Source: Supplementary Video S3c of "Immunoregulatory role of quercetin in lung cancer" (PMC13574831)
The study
The authors test what quercetin, a plant flavonoid, does to lung cancer, using human lung tumour cell lines, mouse models and cultured mouse lung slices. One part uses scratch (wound healing) assays on two human lines, A549 (adenocarcinoma) and H520 (squamous cell carcinoma).

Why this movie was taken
It is one of three replicate control movies for H520; matching movies show cells given 50 µM quercetin. Cells were seeded in a 24-well plate, grown for 24 h, treated with mitomycin C for 1 h (a drug that blocks cell division), scratched with a 100 µl pipette tip and washed with PBS. Imaging started immediately after medium was added. The methods give DMSO as the control for quercetin; the movie legend says only "control". Single-panel, label-free greyscale phase contrast on a Keyence BZ-X800, with no fluorescent marker. One image every 20 min for 20 h (61 frames). No clock or scale bar is visible in the frames checked, and the pixel size is not given.

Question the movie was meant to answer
Without quercetin, what do the cells at the scratch edges do over 20 h, and how does the cell-free area change, if at all?

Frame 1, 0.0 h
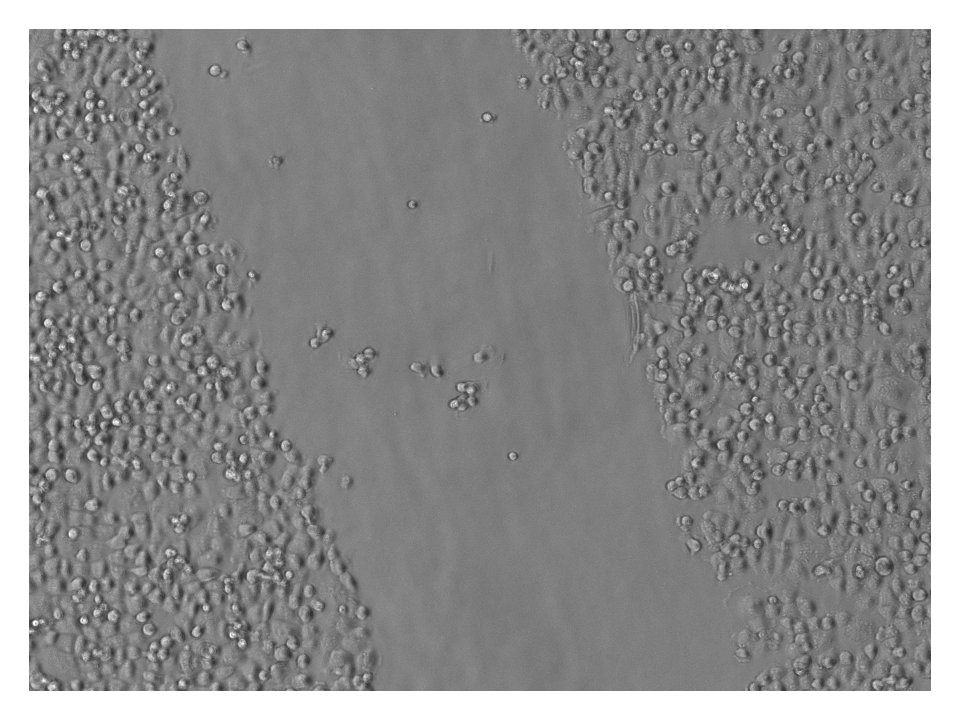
H520 squamous carcinoma cells have just had a strip of their layer scraped away, leaving two facing populations with free edges. Adherent cells grip the substrate through integrin adhesions and hold their neighbours through cell-cell junctions. In other epithelial cultures, losing neighbours on one side releases contact inhibition, and edge cells respond with Rac- and Arp2/3-driven lamellipodia and myosin contraction, pulling followers along or leaving singly. Mitomycin C crosslinks DNA and should largely block division, so any closure here should mainly reflect spreading and migration. This control sets the baseline against which quercetin's effect will be judged.

At time zero the cells show no clear response yet. The margins are ragged, and few edge cells show an obvious broad, flat protrusion into the gap. The wound is almost bare, holding only a few single round cells and small clusters, probably dislodged by the tip and missed by the wash. Behind the edges, flattened, dim polygonal cells mix with many rounded, refractile ones, some apparently lying on top. These could be loosely attached, stressed or dying; one still frame cannot distinguish them. Small cell-free patches, clearest in one of the two layers, show that it is not fully confluent, so those cells already had some free space besides the wound.

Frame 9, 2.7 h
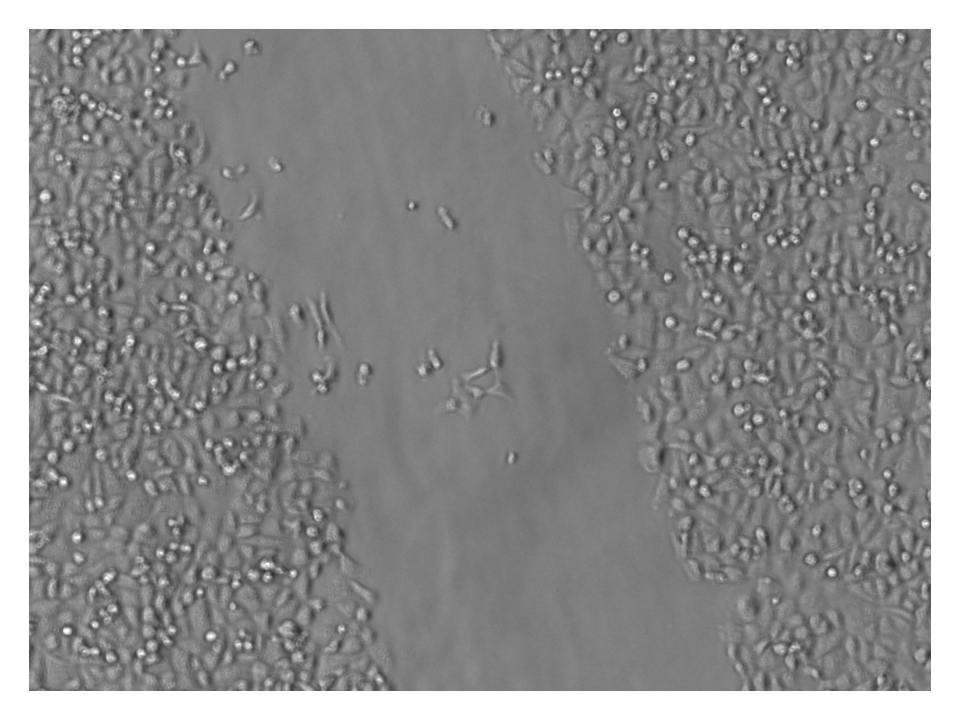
The H520 cells are respreading and starting to migrate into the wound. Within the first hour the layers on both sides become a tighter mosaic of polygonal and spindle-shaped cells, and the bare patch in one layer fills progressively, largely by 2.7 h. This probably reflects renewed integrin adhesion and actin-driven spreading after handling, although a focus change after the first frame exaggerates the early flattening and the number of bright round cells hardly falls. From about 1.3 h, more edge cells extend thin, pointed or fan-shaped processes into the gap. Both margins have crept forward unevenly, shrinking the cell-free area by only about 3% in the first hour and about 13% by 2.7 h, while two tiny round bodies in the gap stay put, so stage drift does not explain it. This early gain may owe as much to spreading as to migration.

Several stranded cells also elongate, starting by 0.3 h, and one cluster opens into a branched group. Those at least are viable and can adhere and polarise without the sheet. Bright round cells persist on the layers, so many have not respread.

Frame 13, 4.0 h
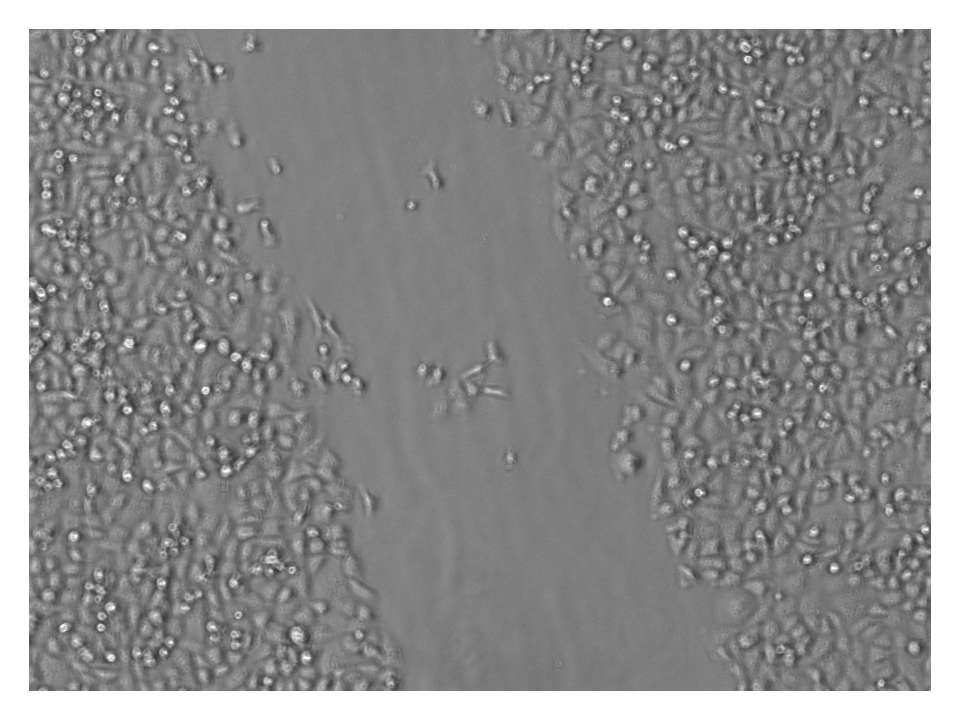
The H520 edge cells now seem to be gaining ground more by migration than by respreading: the layers behind them change little in texture and still carry many bright round cells, yet both margins continue to creep inward. The gap narrows by very roughly another tenth, with the branched group and the small round bodies in it staying put as references.

The advance is loose and uneven. In one layer, flat, dim edge cells push toward the stranded cells beside them. There, separate rounded cells draw together into a short chain by about 3.7 h, perhaps through chance contact and adhesion. On the facing margin, a clump of rounded cells protrudes farther into the gap.

A lone elongated cell in mid-gap travels more than its own length, mostly along the wound, and another moves along the margin. These cells can crawl without sheet contact, but their paths are not simply aimed at closure. Actin protrusion with adhesion turnover probably drives this, though phase contrast cannot show it.

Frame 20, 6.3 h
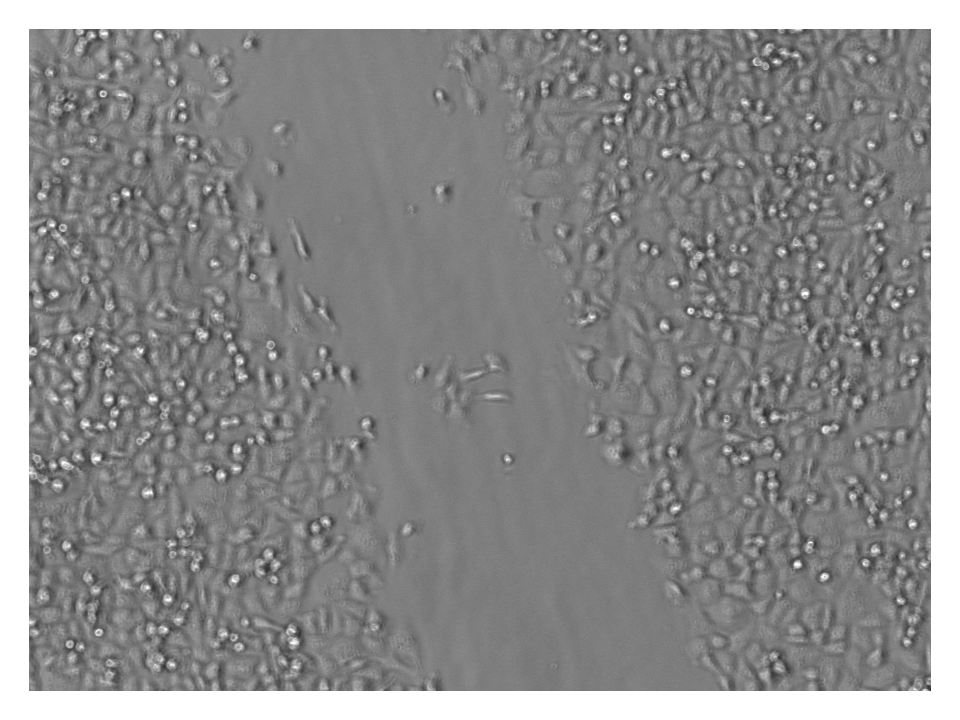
The two H520 fronts keep moving in at an undiminished, modest pace, and the gap narrows by very roughly another 10–20%, while the branched group and tiny round bodies hold their place. Near the wound, flat polygonal edge cells occupy wide areas and fill notches. On one margin they come up around the clump that had protruded ahead, so it now looks joined to the layer. Spreading of edge cells therefore still seems to add to migration, qualifying my earlier emphasis on migration. This could thin the sheet at its border without new cells being made.

Individual crawling continues. A cell that branches around 5.3–5.7 h becomes a spindle lying along the margin by 6.3 h, and others venture just ahead of it. The mid-gap crawler moves little and becomes compact, probably through weaker adhesion or a pause in protrusion. Pre-division rounding is less likely after mitomycin, though a single frame cannot exclude it.

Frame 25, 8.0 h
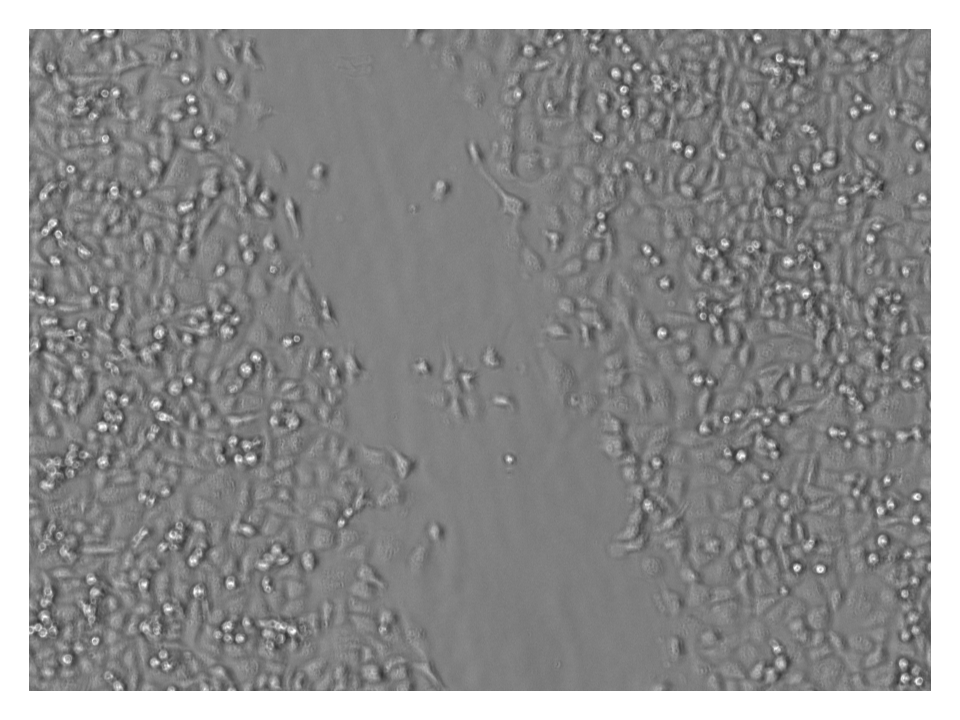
Closure continues at much the same modest pace, through local, unsynchronised advances rather than a coordinated front. Both margins gain, and the gap narrows by very roughly another 10–15%, with the small round bodies staying put. The most obvious advance comes from the rounded clump at one margin: its cells flatten from about 7.3 h and by 8.0 h form a broad tongue reaching into the gap. On the facing side, very thin, flat cells also edge forward. Actin-driven protrusion with fresh adhesion probably powers both.

Also on that facing margin, an edge cell becomes triangular by 7.3 h, and by 8.0 h a long, thin process runs obliquely along the wound. It may be one stretched cell, or a link formed with a stray cell that approached.

Another lone cell crawls more than its own length into the gap. The stranded branched group does the opposite, losing its long bridging extension between 7.7 and 8.0 h and becoming more compact. Retraction or weaker adhesion is likely; this group is not acting as a seed for closure.

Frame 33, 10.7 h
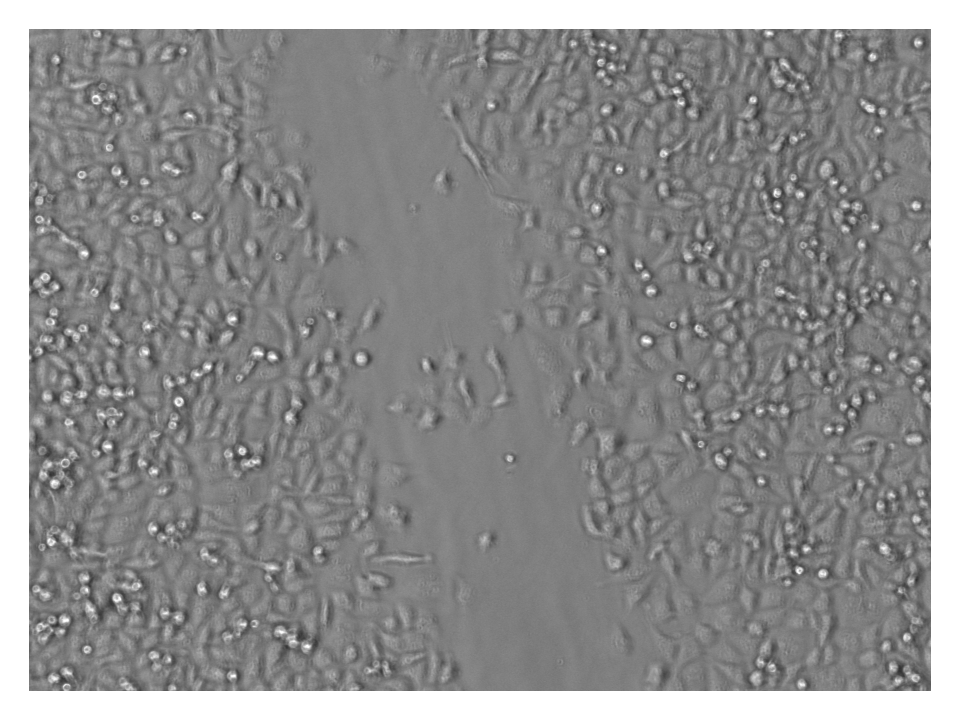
The H520 cells keep closing the wound, but local gains are not all permanent. The gap narrows by very roughly another 15–25% across much of its length, with the tiny round bodies still fixed. The tongue seen at 8.0 h breaks up: by 9.0 h a leading cell appears separate and then nears the stranded group, while the margin behind falls back. Cell-cell cohesion there was probably too weak, or rear adhesion too strong, for followers to keep pace.

Elsewhere the sheet catches up with a lone cell crawling mostly along the wound, which reaches the margin by about 10.3–10.7 h. Another single cell crosses further into the gap. The long process on the facing margin resolves into two elongated bodies around 9.0 h, favouring a link between cells over one stretched cell.

One edge cell compacts around 9.7 h, spreads again into an angular shape at 10.0–10.3 h, then becomes a smooth, bright sphere by 10.7 h; entry into a residual mitosis, detachment or death could explain this.

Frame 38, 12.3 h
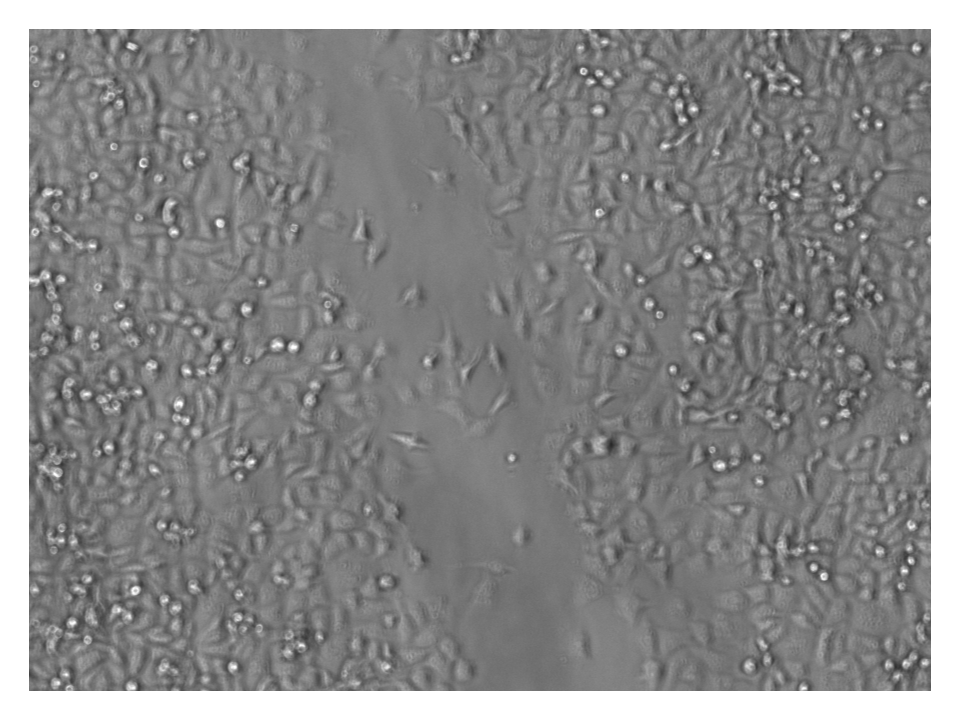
The H520 cells keep closing the wound, which narrows by very roughly another 15–25% in many places while two tiny round bodies barely move. Progress is still loose: on one margin, cells push out by about 11.0 h, separate from the edge by 11.7 h and crawl ahead, so weak cell-cell cohesion remains a likely reason for the uneven front. On the facing side, flat cells fill in around the linked elongated cells. Mid-gap, the stranded cells extend branches and now nearly span the space to that margin, although one has crawled away from them. My earlier view that this group does not help closure may need revising.

The edge cell that rounded by 10.7 h stays a smooth sphere until 11.3 h, splits into two equal, adjoining bodies by 11.7 h, and these flatten by 12.0–12.3 h while a thin link still joins them. About an hour of rounding followed by paired respreading strongly favours a residual division: mitomycin C may spare cells already past DNA replication. One such event would add little to closure. Uneven shading at 12.3 h makes the thinnest edges uncertain.

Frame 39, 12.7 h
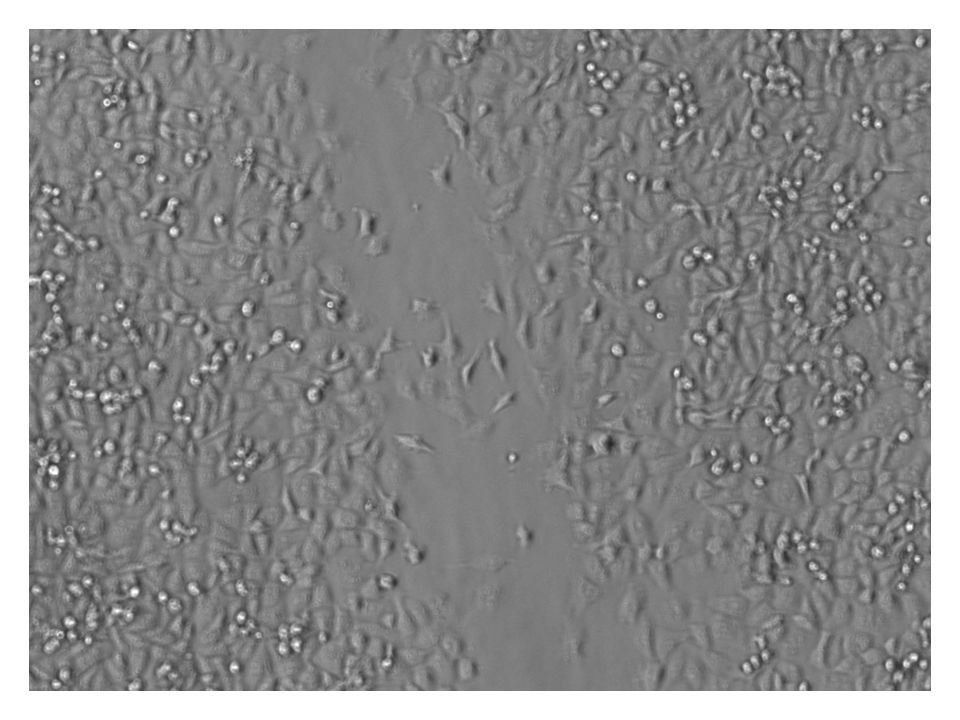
The H520 cells reshape more than they advance over this single 20-minute interval. Neither margin shifts clearly and the tiny round bodies stay in place, as expected for a front this slow. More even shading makes thin edges easier to see, so apparent gains there should not be counted as closure.

Individual cells are livelier. At the margin beside the stranded group, one of the two cells from the recent division becomes angular and sends a thin process toward the group while still joined to its sister by a thin bridge; dim, flat cells already lie between. In the group, a branched cell becomes a spindle while a rounder neighbour turns angular. Another lone cell puts out several short points and shifts slightly farther into the gap. Probably, local actin protrusion and retraction are continually re-choosing each cell's leading edge. This strengthens the case that stranded cells may help bridge the wound, but no firm junction is visible yet.

Behind that same margin, a large rounded cell, already indented at 12.3 h, collapses into a ragged group of small fragments by 12.7 h. This favours death, perhaps apoptosis, possibly from mitomycin damage.

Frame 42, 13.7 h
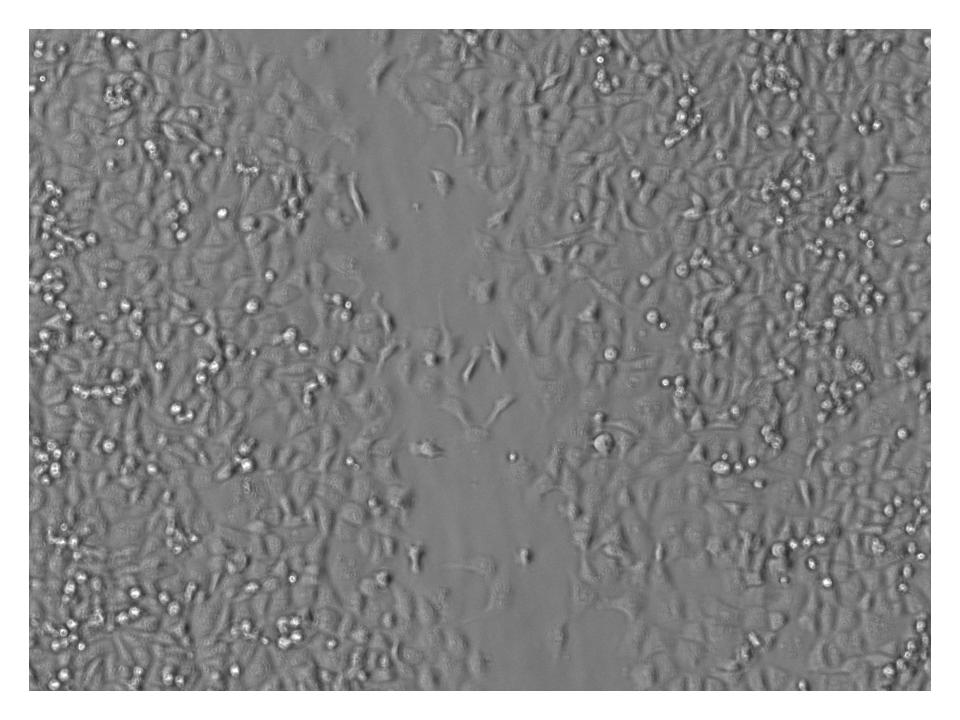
The H520 cells close the gap at least as fast as before, now partly by linking across it. Both margins advance, so that the remaining cell-free area shrinks by about a quarter in this hour, while the two tiny round bodies hold still. Edge cells close in on the stranded group, and within it the spindle lying toward one front lengthens. By 13.7 h it and a neighbour meet at a flat cell, forming a V that spans much of the remaining space. This strengthens the bridging idea, though contact in phase contrast does not prove a junction.

Single-cell crawling stays erratic: an adjoining pair ahead of one margin separates by 13.3 h into a spindle along the edge and a rounder cell, probably because contacts are weak.

Behind the facing margin, an angular cell rounds into a large, bright sphere by 13.7 h, from residual mitosis, detachment or early death. Within the other layer, one member of a rounded cluster becomes dim and granular by 13.3 h, suggesting death, though neighbouring flat cells appear intact.

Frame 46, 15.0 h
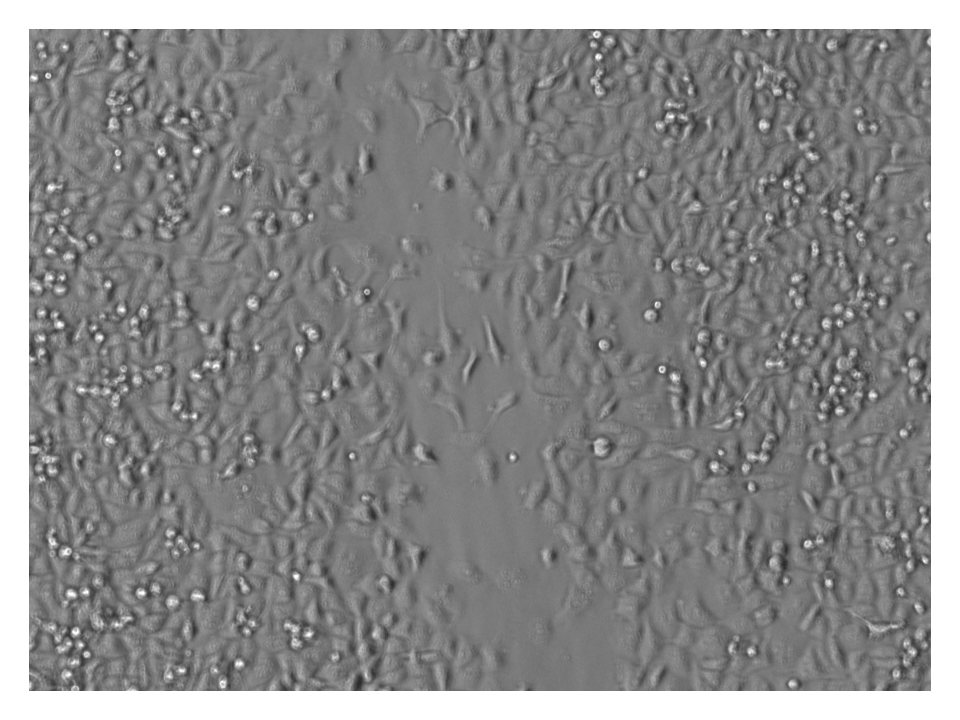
The H520 cells keep closing the wound slowly, increasingly by joining up with cells already inside it. Both margins gain modestly, with the two tiny round bodies still fixed, and the gap is tightest just above the stranded group, where a lone cell from one side and flat cells on the other now face each other across a narrow space.

Movement is still not directed straight across. A spindle ahead of one margin shortens and shifts along the wound, while lower down a compact lone cell crosses to the facing edge. There, an edge cell becomes stellate by 15.0 h, its arms reaching into the gap. The V persists, but its flat central cell seems to move away, leaving thin processes; the bridge is therefore probably a changeable contact rather than a firm junction.

The large bright sphere has not visibly divided, leaving its fate open. Within one layer, a rounded cluster turns rough and granular by 14.7–15.0 h, perhaps blebbing or dying, while nearer the wound another rounded cell elongates, so some can still respread.

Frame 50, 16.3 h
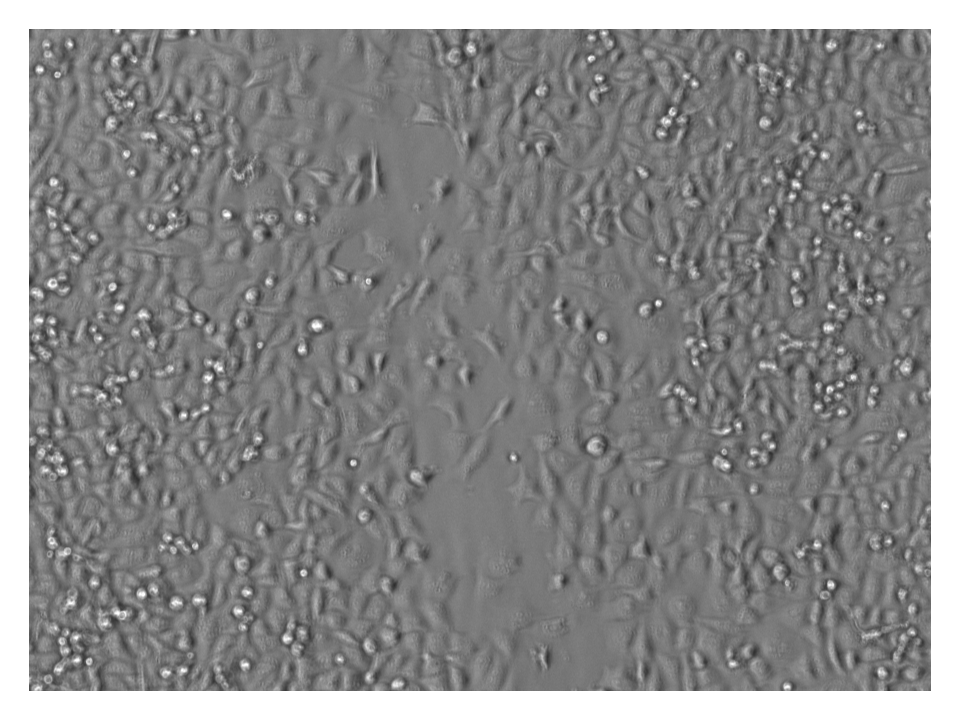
The H520 fronts are now meeting locally, so closure becomes patchy: just above the stranded group, flat cells from both sides and intervening strays leave only narrow spaces. The lower wound also shrinks but remains the widest open part, with fixed tiny round bodies ruling out drift. Lamellipodial spreading is probably filling the last narrow stretch.

Within the stranded group, one arm of the V lengthens toward the flat cell beneath it by 16.3 h, while the other dims and flattens. Above them, slender spindles become broader or more compact, consistent with contacts that are remade rather than fixed. The stellate edge cell loses its long arms and becomes triangular by 16.0 h. On the opposite margin, a compact cell stretches along the wound from 15.7 h, again not directly across.

The large bright sphere still has not divided about 2.7 h after rounding, making a quick normal mitosis less likely; mitotic arrest, detachment or death remain possible. In the opposite layer, a cell that has stayed rounded and lumpy for hours smooths into a brighter sphere by 15.7 h, its fate equally unknown.

